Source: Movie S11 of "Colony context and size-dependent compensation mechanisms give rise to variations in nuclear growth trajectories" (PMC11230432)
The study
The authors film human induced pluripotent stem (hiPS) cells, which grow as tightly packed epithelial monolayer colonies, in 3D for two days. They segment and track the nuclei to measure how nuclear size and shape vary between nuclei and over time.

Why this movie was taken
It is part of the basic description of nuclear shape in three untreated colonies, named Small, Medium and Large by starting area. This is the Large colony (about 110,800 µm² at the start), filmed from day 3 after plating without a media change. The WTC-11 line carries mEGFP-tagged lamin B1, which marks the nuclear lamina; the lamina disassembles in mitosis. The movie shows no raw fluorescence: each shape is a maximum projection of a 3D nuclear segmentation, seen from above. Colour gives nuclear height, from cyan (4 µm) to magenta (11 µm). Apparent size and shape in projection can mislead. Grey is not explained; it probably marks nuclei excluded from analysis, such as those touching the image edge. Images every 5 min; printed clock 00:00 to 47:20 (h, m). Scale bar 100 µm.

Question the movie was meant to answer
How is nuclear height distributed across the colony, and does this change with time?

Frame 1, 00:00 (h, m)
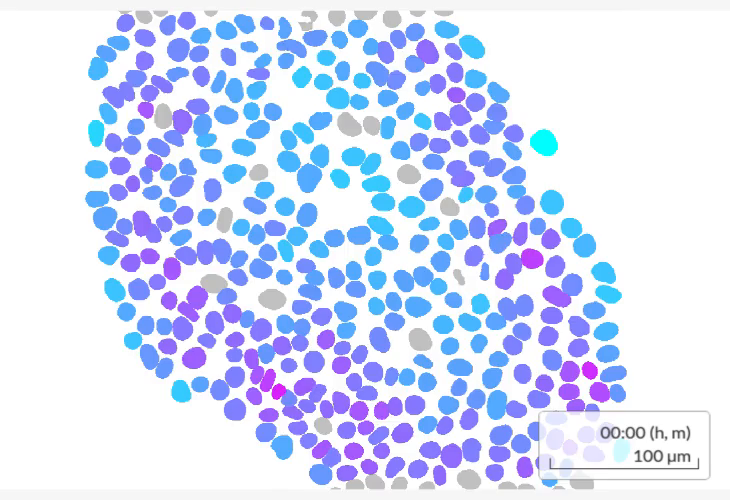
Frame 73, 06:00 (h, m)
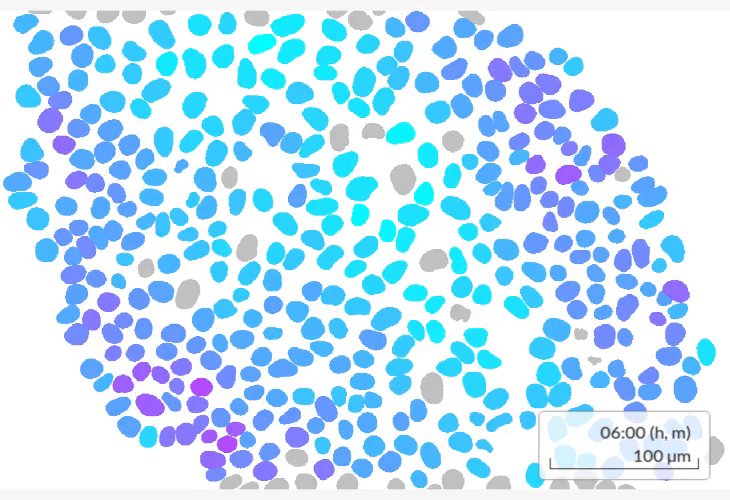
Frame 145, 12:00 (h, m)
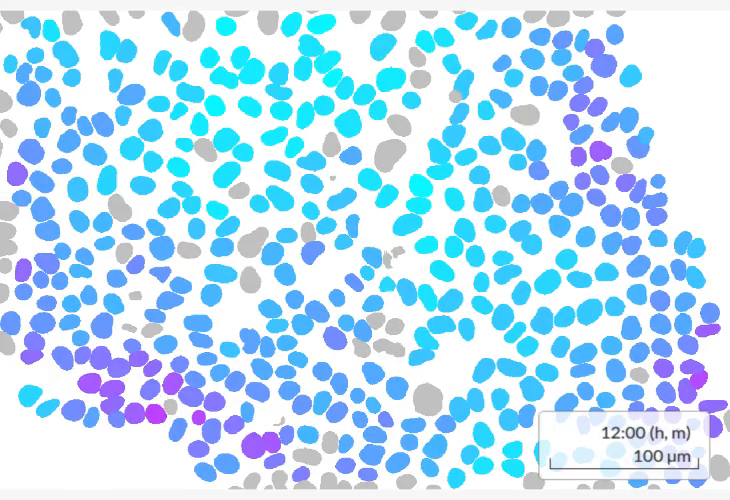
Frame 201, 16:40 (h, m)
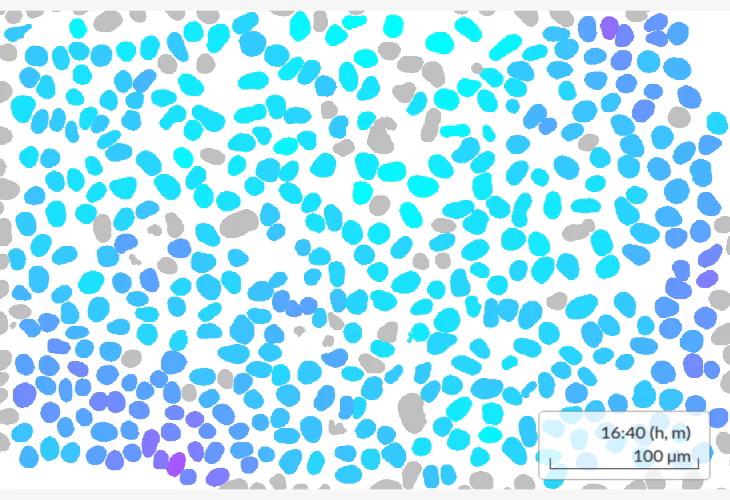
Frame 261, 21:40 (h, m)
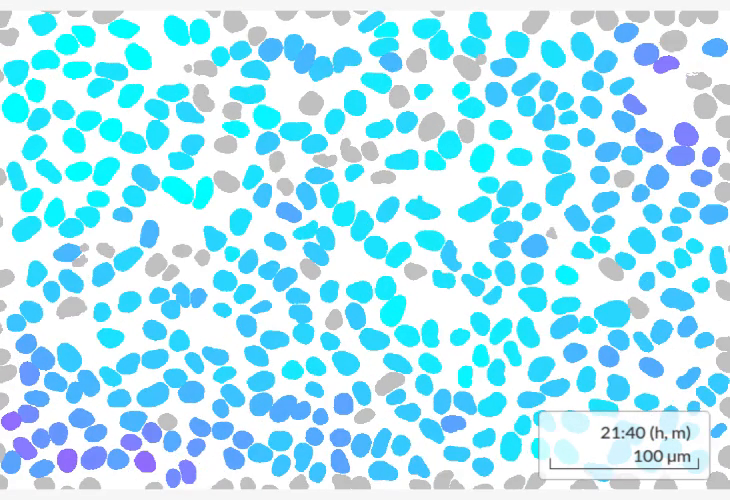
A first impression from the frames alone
Nuclear height falls for more than a day, then reverses once spreading stops. Seen: tall flank bands at 00:00 give way to a mostly flat, even field by 27:00-34:00, then tall nuclei return by 40:30-47:20. My notes put the average near 7.0, then 4.9-5.0, then 6.5 µm. Spreading faded after 29:00 and stopped near 36:00. Inference: the sheet switches from expansion that thins cells to proliferation in place that packs them. Alternatives are ageing medium (it was not changed), a changing sample of measured nuclei, or cells flowing in from outside the field. The notes report no such recovery by about 44:00 in the Small and Medium colonies, so this may be a late-stage regime.

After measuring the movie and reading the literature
Large stem-cell sheet re-thickens, then flows inward
In one large stem-cell colony the nuclei flatten for over a day and then grow tall again, as the paper reports; our added measurement is that in its last five hours the sheet was moving inward, toward its tallest band, and not merely growing in place.

What was not tested comes first. Births and deaths were not counted, nothing perturbs the sheet after 36 h, and only one of three colonies contracts, so no cause is shown.

The first reader is right about what is seen. The Large colony falls from about 6.9 µm to about 5.1-5.2 µm by 28 h, stays low to about 36 h and returns to about 6.4 µm at 46 h. Of two-hour nuclear links, 29% of 1103 gain height at 0-6 h and 69% of 558 at 42-47 h, so a changing sample is not the cause.

The paper already shows this. Figure 3B plots the fall and rise, the text states it for Medium and Large, Figure S3B shows density doing the same, and a packing model ties height to spacing.

The paper does not appear to measure tissue motion. The reader proposed that spreading stops and cells then proliferate in place. This holds for the first part. Areal expansion drops from 0.09 per hour to near zero by 34-36 h. Until about 42 h contraction is weak and, in raw fluorescence, within noise, while the cell count rises; about three quarters of that rise is net production by my arithmetic.

It fails for the last five hours. Strain is then about -0.02 per hour in all three measurements of this colony: masks, the paper's own track colours and raw fluorescence. Time reversal flips the sign and an injected contraction is recovered. Mean motion is inward at four of four edges. About two thirds of 68 overlapping regions contract, and those that contract most gain most height (rho -0.66). Inflow then exceeds the count rise, so net production is near zero. Loss matching division is an inference; debris is plentiful.

The share is uncertain. Over the whole recovery inflow supplies about 64-75% of my count rise, but a third to a half of the density rise read from Figure S3B.

Small and Medium slow almost to zero expansion without contracting. In all three colonies at 42-47 h, regions that converge also thicken, but the link is absent in some earlier windows, and nuclei sometimes gain height during expansion.

The driver may be a death-lined sink, contractility, outside pressure or local medium depletion. The feeding control measured growth rate, not height. Next: repeat the strain analysis on the other baseline and re-fed colonies, count divisions and deaths, use a wider field, and block contractility or death after 36 h.

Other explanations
1. Proliferation in place (first reader): likely the main cause of the first part, 36-42 h (about 75% of the S6 count rise), when mean height already goes 5.12 to 5.69 µm. Unlikely (about 15%) as the main cause at 42-47 h, when height goes on to 6.47 and inflow exceeds the count rise. If Fig. S3B density is the truer measure, proliferation may supply half or more overall.
2. Changing sample: under 5%. Same nuclei gain height; the whole distribution shifts. Grey fraction did change.
3. Debris or segmentation artefact: under 5% for the whole rise, though isolated magenta blobs may be debris or merges. It weakens late counts more than motion.
4. Ageing medium as trigger: cannot tell. The re-feeding control measured nuclear growth rate, not height (Fig. S10). Small and Medium did not contract on the same schedule, but local depletion may scale with colony size.
5. Inflow from outside the field: supported at 42-47 h as the proximate mechanism; part of the best explanation.
6. Nuclear growth within the cell cycle: contributes. Same-nucleus height also rose during expansion (Large +0.095 at 18-24 h; Medium +0.37 at 0-6 h and +0.26 at 18-24 h), so a height gain alone does not prove contraction.
7. Stage drift or magnification change: under 2%. Drift has no divergence; the convergence is local and mostly along y.

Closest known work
PMC11230432 (source, opened): same height and density curves and crowding account; left as new is only the measured strain rate, its sign change in the Large colony, and the local match of convergence with height gain. PMC13494834 (opened for a term search, a check, hits only in the reference list; abstract): epithelial monolayers expand from confinement to a common final density; shares the end of expansion, and I saw no late inward flow. Not opened, abstracts only: PMC7312920 (crowded epithelia often grow in height; other cells), PMC12571905 (crowding triggers extrusion; possible loss route), PMC11285874 (flows in confined spreading aggregates), PMC4726213 (uniform nuclear heights in monolayers). Retraction (dewetting) of epithelial islands is a remembered lead, not checked, so the literature comparison is thin.

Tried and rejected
Rejected: sampling artefact; tracking bias; 'no recovery in Medium' (slight upturn).
Went against or limited my reading: 2 of 3 colonies never contract; contraction at 36-42 h is weak (mask median -0.0026; fluorescence -0.0054±0.0047, within noise) although height already rises; Fig. S3B implies a larger density rise than my counts; local height-strain coupling is absent in some windows (Large 18-24 h rho +0.04; Large 30-36 h -0.19, p 0.12; Medium 30-36 h -0.08; Small 0-12 h +0.14 and +0.03); nuclei gain height during expansion in some windows. Net production by S11 is +0.009 and +0.016 at 37.5 and 40.5 h, then -0.005 and -0.007.
My earlier draft called the whole rise mostly convergence; this was too wide and is narrowed to after 42 h. Checks gave no result.

